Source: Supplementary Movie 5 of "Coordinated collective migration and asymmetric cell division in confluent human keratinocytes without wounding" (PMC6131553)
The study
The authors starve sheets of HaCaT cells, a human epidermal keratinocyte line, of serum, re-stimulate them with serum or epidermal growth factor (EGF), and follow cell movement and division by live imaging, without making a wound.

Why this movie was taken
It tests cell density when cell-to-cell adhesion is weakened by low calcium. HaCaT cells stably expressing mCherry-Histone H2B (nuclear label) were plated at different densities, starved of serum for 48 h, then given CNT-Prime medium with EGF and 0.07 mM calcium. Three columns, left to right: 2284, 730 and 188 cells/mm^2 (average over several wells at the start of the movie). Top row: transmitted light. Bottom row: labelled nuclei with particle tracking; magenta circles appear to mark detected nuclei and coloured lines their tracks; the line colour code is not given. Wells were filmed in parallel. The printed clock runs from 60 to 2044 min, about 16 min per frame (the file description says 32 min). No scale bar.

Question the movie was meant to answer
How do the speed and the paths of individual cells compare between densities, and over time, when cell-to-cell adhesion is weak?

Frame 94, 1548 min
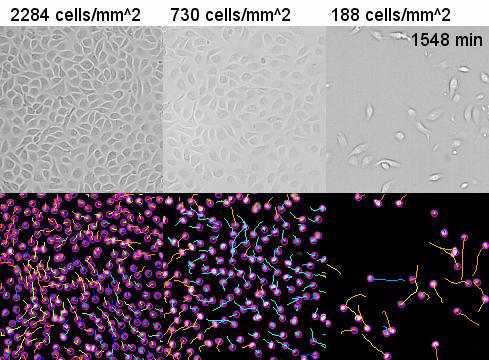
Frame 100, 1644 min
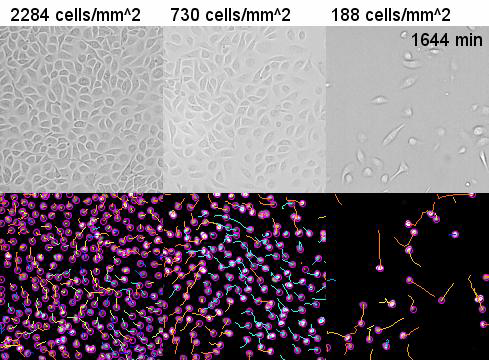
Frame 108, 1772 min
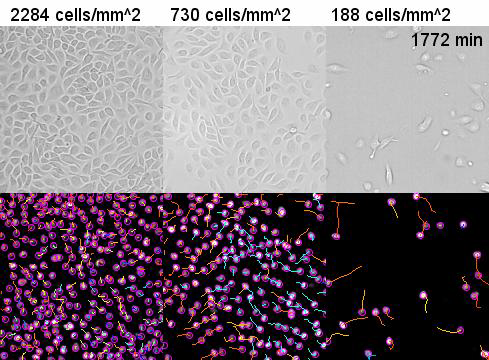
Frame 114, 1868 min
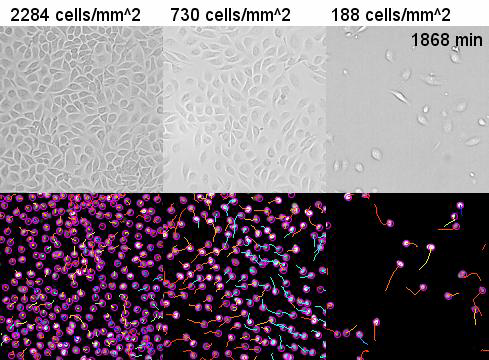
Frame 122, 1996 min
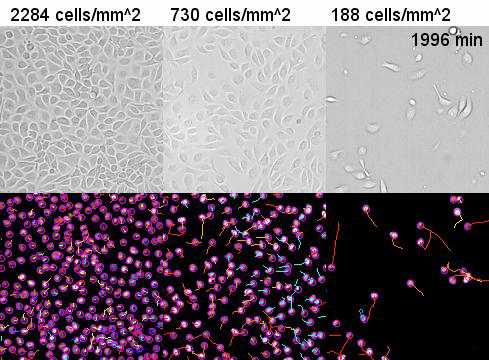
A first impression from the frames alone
Motility fades in order of density: densest layer first, middle field hours later, sparse cells little affected. Seen: the densest layer slows from about 1550 min and is nearly still by 2044 min. The 730 cells/mm² trails shorten from about 1932 min, while sparse cells keep making long runs to the end. The densest nuclear count barely changes and these cells streamed well at the same count earlier, so added crowding does not explain the arrest. Inference: a shared resource or signal may run down at a rate set by cell number, for example EGF removed by receptor uptake, nutrients or pH. Alternatives are slow adhesion strengthening, secreted matrix, or a jamming-like change in cell shape at constant number. The order of slowing makes depletion testable and would change how the density effect is read.

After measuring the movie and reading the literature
Crowded skin cells slow late; already plotted
In the one field shown, densely packed skin cells lost more than half their peak speed by 34 hours without gaining numbers; the paper already plots such slowing, and neither movie nor plot shows it starting first in the densest cells.

Keratinocytes starved for two days and given EGF become motile over hours and later quieten. The first reader saw the densest low-calcium layer quieten first, the middle layer hours later and sparse cells hardly at all, and proposed that something in the medium, perhaps EGF, runs out sooner where cells are many.

First, what is missing or went against this. No EGF, ERK or medium-refresh data exist, and there is one crop per density. The order fails at its start: the quadrants of the two fields overlap, and with shared field motion removed the middle field drops below 90% of peak before the dense one (780 versus 1180 min). The 75% level still comes later in the middle field, and the dense field loses more, so a difference in depth survives, for one field each.

The dense slowing is real in this field: 4 of 4 quadrants end at 0.39-0.49 of peak, under any linking gate, after drift removal (0.43), and in transmitted light without overlay. The nuclear count is flat, and cells with equal numbers of neighbours slow too. Movie 8 repeats the slowing in 4 of 4 dense quadrants, but there the count rises, so slowing at constant count is seen in one field only. Sparse cells show no clear loss, although their crop thins by more than half.

The source paper already plots the result. In Fig. 2b the 188 curve stays nearly flat, 730 loses about half and 2284 about 30% (by eye). Those three-experiment means do not show the densest cells fading first or most, and this crop slows more than its average. Other panels lean the other way: in Supp. Fig. 2b losses follow density, and in Fig. 2d persistence falls late at 3624 cells/mm².

Cause cannot be told. Depletion is plausible, but simple depletion predicts a delay inversely related to density, which is not seen, and peak time at confluence shifts with calcium. A pure clock also fails: sparse cells persist, and middle-field cells with few neighbours did not slow whereas those with more did. I favour a transient activation programme limited by contact and density, at under even odds; depletion and jamming at constant number stay open. Refreshing EGF medium at about 25 h would help to separate them. The observation is already in print as a curve, and only its untested cause has some interest.

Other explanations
1. Depletion of EGF or nutrients, or acidification, set by cell number: about 25%. For: sparse cells stay fast; EGFR activity is needed (Fig. 1f); in the dense field slowing is independent of near-neighbour number; at equal neighbour number (9-11) late speed is 1.26 in the dense and 2.77 in the middle field, though dense was slower throughout; Supp. Fig. 2b losses follow density; the confluent 0.07 mM curve in Fig. 2a, possibly a denser layer (density not stated in its legend), falls by about half. Against: simple depletion should delay slowing roughly as 1/density, not seen in the movie or Fig. 2b; at confluence peak time changes with calcium, about 13 versus 20 h; slowing in the middle field does depend on local neighbours.
2. Adhesion or matrix maturation, jamming at constant number: about 25%. For: flat count; local-neighbour effect in the middle field. Against: 0.07 mM calcium should keep cadherin contacts weak (established knowledge); shape and traction not measured.
3. More cells: rejected for this dense crop (239 to 233); may contribute in the middle crop (127 to 151) and in Movie 8 dense.
4. Artefact: about 3% for the dense slowing (no repeats; transmitted light; gates; drift removal). For the ORDER claim, single-crop sampling is the likely source.

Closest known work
Nearest, opened: PMC6131553, the source, which plots the same experiment's late fading in Fig. 2b; left as new is only that in one crop the slowing came with a flat nuclear count. PMC9371707 (passages opened): HaCaT sheets leaving quiescence; its model predicts stagnation as central density rises; differs in serum, confluence and mechanical cause. PMC5990758 (passages opened): MDCK with division blocked, speed tied to density; there density changes. PMC7404176 (search opening only): junction maturation towards static monolayers. PMC10392064 (search opening only): EGFR axis and oral keratinocyte motility. Searches in checks (titles and abstracts only) gave no test of density-timed EGF depletion in keratinocyte motility. PMC4687586 could not be opened and is not used.

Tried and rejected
Ring-template detector mis-placed nuclei; replaced by a blob detector checked by overlay. Trail-pixel counts rejected: colour changes with time. They fall early in the dense field (11.9 to 8.0 by mid-movie), against my speed curve. Decorrelation saturates for fast cells. Shuffled-frame linking gives dense-field false tracks as fast as real ones, so peak speeds are uncertain; block matching was added. Sparse linking is poor and gate-dependent (late/peak 1.35-1.54 in a check, end/peak 0.81). My earlier statements of 'no drift' and of a shared peak were too strong; corrected by a check.

